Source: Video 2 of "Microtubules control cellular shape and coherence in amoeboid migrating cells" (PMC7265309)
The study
The authors film mouse dendritic cells, grown in culture from blood precursor cells, as they migrate in confined settings (under agarose, in microchannels, among pillars, in collagen gels), and ask what the microtubule cytoskeleton does in cell shape and movement.

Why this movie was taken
It follows individual microtubules in a cell flattened under a pad of agarose, an assay in which cells migrate along a gradient of the chemokine CCL19. No drug treatment is mentioned for this movie. The cell expresses EMTB-mCherry, the microtubule-binding domain of ensconsin, which labels microtubules along their length. Imaging is by TIRF microscopy (near the coverslip) with inverted signal, so dark means more label. Left panel: leading edge. Right panel (purple frame): trailing edge of the same cell. Black and purple arrowheads were added by the authors to point out microtubules. One frame every 2 s, about 5 min in all; clock in min:s. Scale bar 5 µm.

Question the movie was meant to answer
How do individual microtubules behave over time at the front and at the back of a migrating dendritic cell, and do the two regions differ?

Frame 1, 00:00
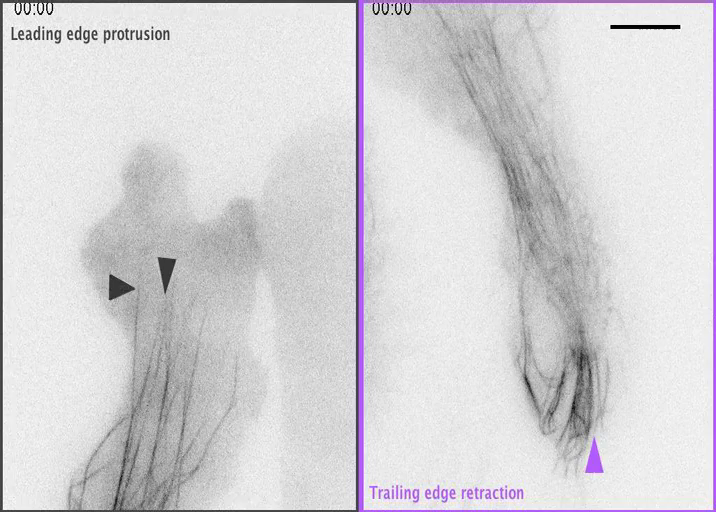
A dendritic cell migrating under agarose pushes its front forward mainly by actin polymerization and pulls in its rear by actomyosin contraction. Its microtubules generally radiate from a centrosome near the cell body, which lies outside these views, with plus ends outward that switch between growth and shrinkage. In other cells, depolymerizing microtubules can release the RhoA activator GEF-H1 and so promote contraction, so local differences in microtubule stability could help decide which part of the cell retracts. The movie tests whether front and back differ in this way.

At the start, the front holds a sparse, roughly parallel array of single or thinly bundled microtubules pointing into the protrusion. The two marked ends stop roughly 10 µm short of the most advanced lobe. The lobes contain only diffuse label, probably unbound EMTB-mCherry, so this cell extends its foremost region without detectable microtubules there, although filaments above the TIRF field would be missed.

The narrow tail is packed with microtubules along its length, and near its tip they gather into dense clusters, some of them bent or hooked. The bends could reflect compression by a shortening tail or growth along its boundary. A single frame shows arrangement, not dynamics, so stability at either end is still unknown.

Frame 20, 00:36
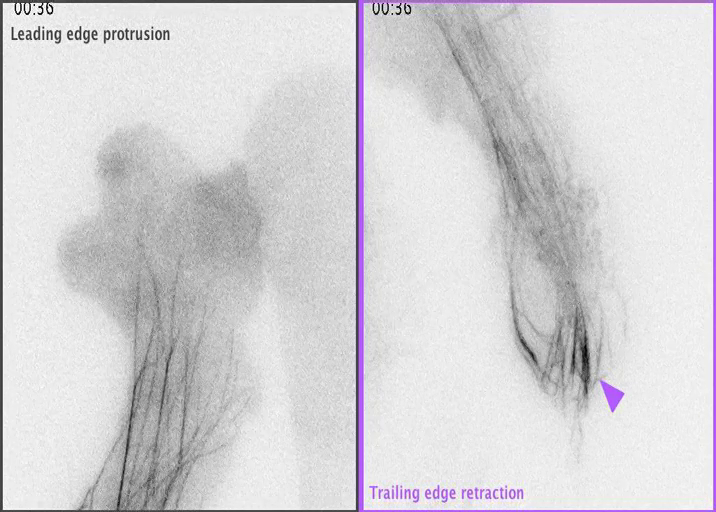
At the front, microtubules grow into space the cell has already opened. The lobes push out about 1.5-2.5 µm and the cleft between them partly fills, while still holding only diffuse label. Behind them, the central filament ends advance about 3-4 µm, roughly 5-7 µm/min, one of them newly marked midway. The marked filament along the left flank gains less than about 1 µm meanwhile. Neighbours advancing past a nearly paused one cannot simply be carried forward together, so plus-end growth is the simplest reading, though filaments dropping into the TIRF field could add to it. Protrusion leads and microtubules follow.

At the rear, the tail retracts: the dense cluster and the hooked bundle move about 3 µm toward the cell body, probably hauled by actomyosin contraction, leaving thin strands trailing behind. One microtubule does more than ride along. Of two thin filaments beside the cluster, the inner loses roughly 3 µm from its distal end between about 00:08 and 00:22, while its outer neighbour and the cluster recede about 1 µm, which suggests depolymerization during the hauling. The outer one, marked at 00:34, then draws in its splayed end.

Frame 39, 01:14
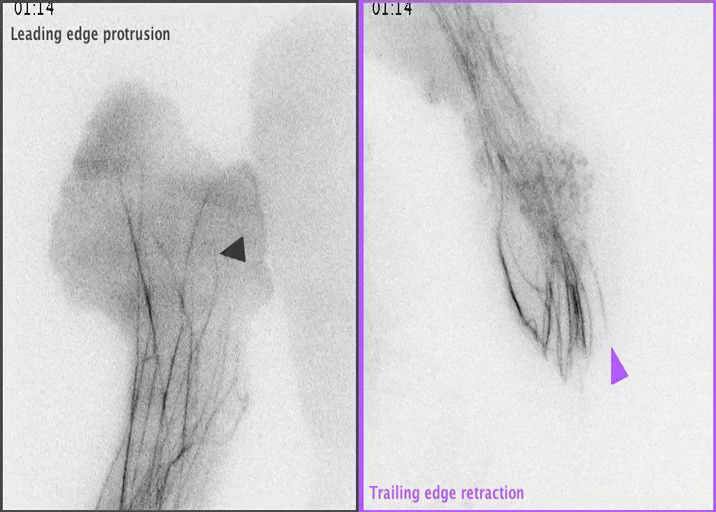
The front microtubules keep elongating and now enter the lobes themselves. Two central filaments diverge, one toward each lobe, advancing an estimated 4-5 µm in 38 s, with a third, newly marked end behind them. The right-hand lobe's forward edge barely moves, yet its microtubule comes close to it, which strengthens plus-end growth over forward carriage. The left-hand lobes fill into one broad protrusion that advances mostly after 00:48, and its foremost region still shows no filaments. Actin probably drives that advance, while microtubules persist and extend into space already opened. Entering both lobes, they have not yet singled out one.

At the rear, the hooked bundle and tip cluster move roughly another 2.5 µm inward, still consistent with contractile hauling. The cluster also thins and the faint strands beyond it disappear, hinting at net microtubule loss, though unbundling or lifting out of the TIRF field could do the same. Individual filaments behave differently. The outermost one, marked near the end of this interval, recedes about as far as its neighbours. The one between it and the cluster holds its end almost still until about 01:04 while the cluster moves past it, so it probably grows as the tail retracts.

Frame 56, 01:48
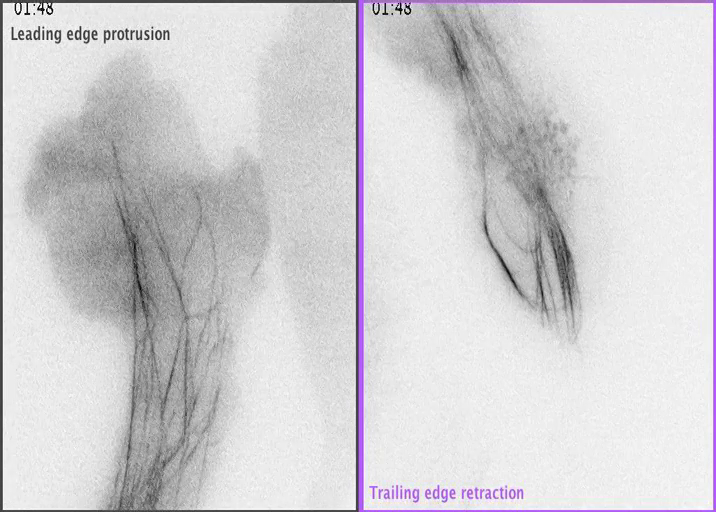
At the rear, a microtubule shrinks clearly from its distal end. The outlying filament beside the tip cluster, marked earlier, loses about 5 µm between 01:22 and 01:36, roughly 20 µm/min, and is gone by 01:42. Its remaining shaft stays just as distinct while the end runs back, so depolymerization explains this better than lifting out of the TIRF field. The remaining cluster and hooked bundle move inward only about 2-2.5 µm over the whole interval, so contractile hauling continues alongside the loss but cannot account for it.

At the front, microtubules differ by lobe. The left-hand lobe keeps advancing and adds a sideways bulge, and a filament reaches farther into it, still behind its foremost edge. The right-hand lobe advances little. A neighbouring filament, marked earlier, grows up to meet the longest microtubule there, and at 01:36 that microtubule abruptly kinks sideways at the meeting point, then eases by 01:48 without net progress of its end. The two probably became linked or pushed on each other, although resistance from actin at the stalled edge could also bend it. Microtubules remain in both lobes, without a clear choice yet.

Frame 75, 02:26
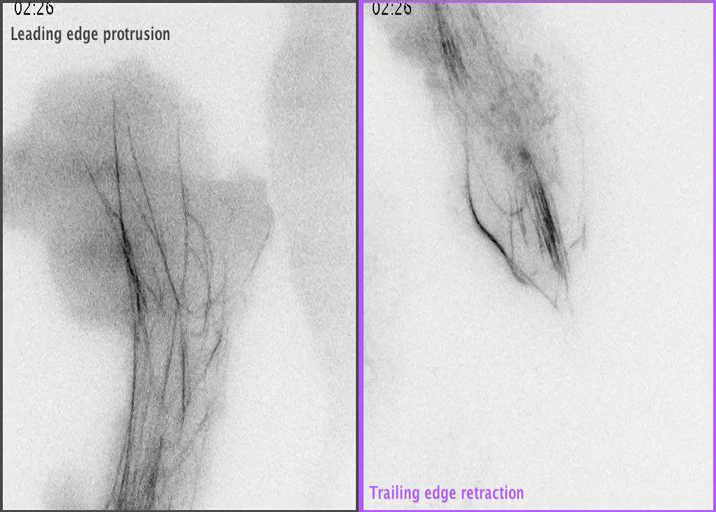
At the front, the microtubule array becomes biased toward the left-hand lobe. Its forward edge stalls and spreads sideways beyond the view, yet its leading filament extends roughly 3 µm, more than half of it after 02:14, narrowing the gap to the edge. With that edge stationary, plus-end growth is more likely than forward carriage. A second filament extends about 4 µm alongside, and another turns toward the sideways bulge. The formerly bent central filament also straightens, lengthens and now points forward rather than into the right-hand lobe, whose tip blunts and pulls back slightly. That lobe still holds curved microtubules, so it has not been abandoned.

At the rear, growth and shrinkage occur side by side. The marked filament between the hooked bundle and the main cluster shortens by about 5 µm relative to its neighbours between 01:54 and 02:12, far faster than the tail retracts, which favours depolymerization. A few micrometres away, a new filament extends from the curved one inside the loop, from about 01:56, and reaches the hooked bundle by 02:06, where it stays. A bent filament also appears at the tail margin by 02:20, through growth or movement into the TIRF field. Rear microtubules therefore turn over rather than simply disappear.

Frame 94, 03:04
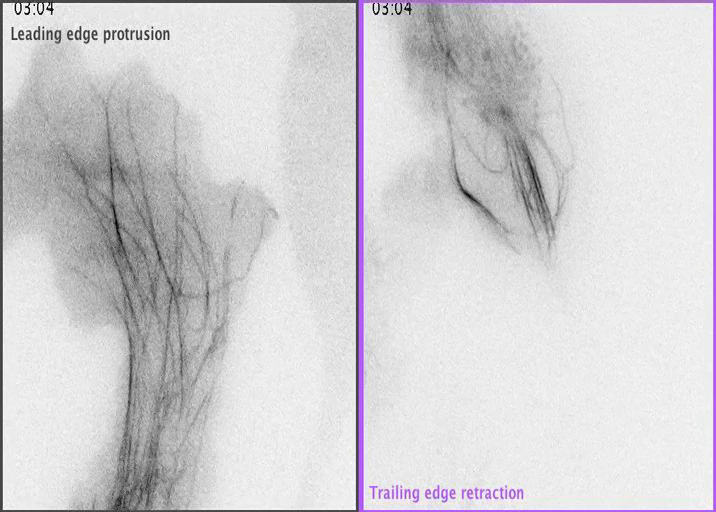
At the rear, the microtubule that had grown across to the hooked bundle now switches to shrinkage while its neighbours remain. The marked filament still touches the bundle at 02:34, lets go by 02:36 and runs back past the curved filament by 02:46, losing roughly 5 µm. Shrinkage from its distal end, a catastrophe after more than 20 s of contact, explains this better than uniform lifting out of the TIRF field. The curved filament persists, and others become clearer beside the cluster, so loss is selective. The hooked bundle also loses its distal connection to the tail tip around 02:36-02:44, while the whole array moves inward roughly another 3 µm, probably by contraction.

At the front, the array becomes denser and fans out. The left-hand lobe sends out a new projection, followed by a faint filament, and microtubules enter its flank. Filaments also persist or extend in the narrowing right-hand lobe, weakening the earlier suggestion of bias to the left. Front microtubules thus mainly explore and persist, whereas rear ones more often shrink back.

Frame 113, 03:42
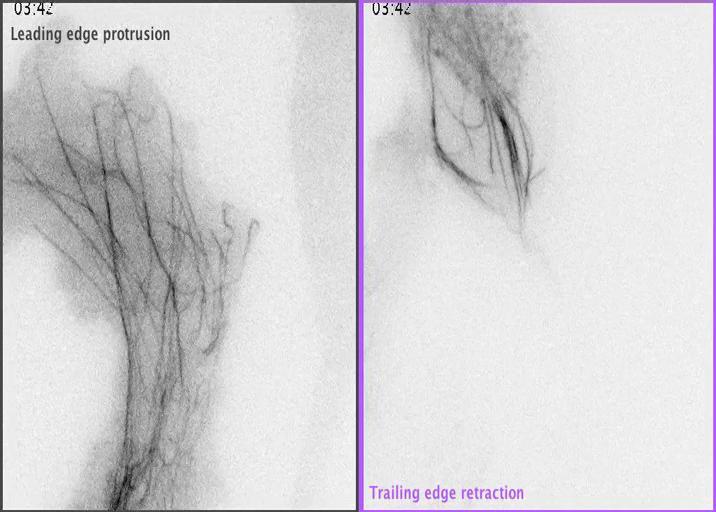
At the rear, another microtubule first grows and then switches to shrinkage, so dynamic turnover continues during retraction. A filament between the hooked bundle and main cluster keeps extending while the tail moves inward, reaching the tail's rear margin by 03:28-03:30. Its end then pulls back about 3.5 µm between 03:32 and 03:42, around 20 µm/min, while the bundle and the curved filament move only about 1 µm, strongly suggesting catastrophe followed by depolymerization. The bundle persists and again shows a faint link to the tip, so the earlier loss of that connection was not lasting. Hauling goes on throughout, by roughly 3.5 µm over the interval.

At the front, microtubules extend several µm into the flank of the left-hand lobe, and long filaments run deep into the lobe itself. A newly marked filament crosses toward that lobe by about 1.5-2 µm after 03:30 and meets a longer one. The right-hand lobe shrinks, yet its microtubules remain, with hooked ends; filaments also curl in the central lobe as its edge stalls or indents. They probably buckle under membrane or actin flow pressure. Local retraction therefore need not bring immediate microtubule loss.

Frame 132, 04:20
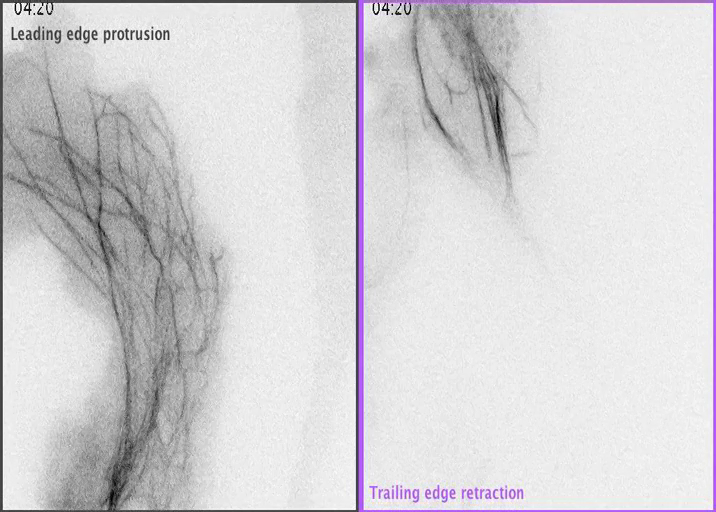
The front resolves its competing lobes: the right-hand one collapses almost completely and the central edge also draws back, while the left-hand lobe persists. Microtubules in the collapsing lobe share two fates. The outermost one first loses its hook and then shortens by about 3 µm or more between 03:52 and 04:04, faster than the nearby margin withdraws, leaving only its sideways base, so it probably depolymerizes, although lifting out of the TIRF field could help. Its neighbour instead folds into a tight hook and is pushed inward with the margin, probably by cortical contraction or actin flow. Because the lobe was already shrinking before this loss, visible loss did not start its collapse. Elsewhere the array crowds together, and one filament extends almost 3 µm farther into the left-hand lobe. Microtubules follow the surviving lobe without being shown to select it.

At the rear, retraction continues by roughly 2-3 µm. The marked distal end of the hooked bundle shortens between 04:00 and 04:08, and a single filament inside the loop runs back about 3.5 µm relative to its neighbours between 04:02 and 04:20. The cluster, the bundle and the curved filament persist, and one filament splays out beside the cluster. Rear loss thus remains selective.

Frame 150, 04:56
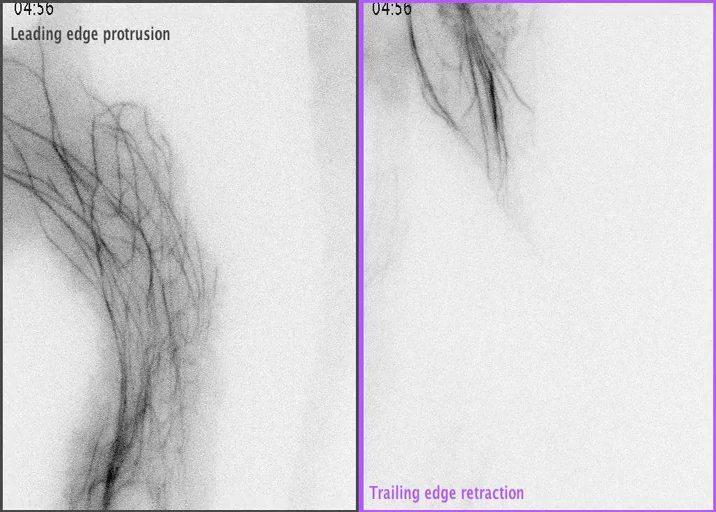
The front consolidates around the left-hand lobe as the margins of the losing lobes keep drawing back, by an estimated 1-2 µm. Beneath the receding central edge, microtubules still arch, consistent with compression, while long filaments continue into the surviving lobe. In the collapsed lobe, the folded microtubule shortens progressively along its hook and is gone by 04:28, while the straight filament beside it stays distinct. Loss from the free end fits depolymerization better than lifting out of the TIRF field. The sideways base of the outer filament fades by about 04:38. Microtubules here are thus lost after the lobe has given way.

The rear retracts somewhat more slowly, about 1.5-2 µm. A short sideways filament shrinks end-on from 04:28, at roughly 14 µm/min, and is gone by 04:36 while the splayed filament nearby remains. The cluster's distal ends separate, probably by partial unbundling, and a thin filament re-extends from the hooked bundle toward the tail tip, so growth also continues.

Overall, microtubules in the surviving front lobe mostly extend and persist, whereas those in the retracting tail and, later, in the collapsing front lobe shorten more often. That association with retraction does not show that microtubule loss triggers contraction.

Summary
This migrating dendritic cell advances by opening lobes, probably through actin polymerization, and then filling them with microtubules. At 00:00 the front lobes hold only diffuse EMTB-mCherry. By 01:14 filaments enter them, and by 02:26 one has gained on a stalled edge, best explained by plus-end growth. The array then fans out. The lobes compete: the right-hand one narrows from about 03:04 and nearly collapses by 04:20, while the left-hand one persists. Microtubules in the losing lobe first hook and fold as the margin draws back; the outermost then shortens at 03:52-04:04 and the folded one is lost by 04:28.

At the rear, the tail retracts roughly 20 µm in 5 min (about 4 µm/min), probably by actomyosin contraction, hauling the hooked bundle and tip cluster inward. Individual microtubules meanwhile shrink much faster, at around 14-22 µm/min where measured: examples fall at 01:22-01:36, 01:54-02:12, 02:36-02:46, 03:32-03:42 and 04:02-04:20. Two of these had first grown outward during retraction. Bundles survive to 04:56.

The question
The movie answers largely, for one cell. Microtubules entering the surviving front lobe mostly extend and persist (01:14, 02:26, 03:42, 04:20). Rear microtubules repeatedly shorten several µm within 10-20 s while neighbours stay, but loss is selective: some filaments grow, and bundles endure. The contrast is not simply front against back, because the collapsing front lobe also loses microtubules. Stability goes with whether that part of the cell is advancing or retracting. A review of dendritic-cell work likewise reports long-lived front microtubules and more frequent shrinkage at the rear (PMC7900162).

Several limits remain. Growth and shrinkage events were not counted systematically; tail hauling obscures small end movements; filaments can leave the TIRF field; and EMTB may itself stabilize microtubules. The movie does not show whether depolymerization drives retraction or accompanies it, nor whether microtubules select the surviving lobe.

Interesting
1. In the losing front lobe, shrinkage of the lobe comes before visible microtubule loss: filaments hook by 03:42 and shorten from about 03:52. Loss may therefore reinforce a retraction already begun, for instance by releasing GEF-H1, which is known to link depolymerization to contraction in dendritic cells (PMC7900162). The order is clear for these two filaments; the role is a guess. Imaging microtubules, GEF-H1 and myosin together in competing lobes would test it.

2. The rear's hooked bundle and cluster outlast single filaments. Crosslinking or tubulin modification may protect them, though overlapping filaments could mask individual losses. Confidence is moderate. Staining for acetylated or detyrosinated tubulin, or acute nocodazole treatment during imaging, would test this.

3. The collapsing right-hand lobe lies against a diffuse, filament-free area, probably a neighbouring cell, from 00:00 until about 01:48, and is still close to it at 02:26. Contact may have blocked it or biased lobe choice. Confidence is low, since the chemokine direction is unknown and this is one event. Comparing lobe lifetimes with and without contact, using membrane-labelled neighbours, would test it.

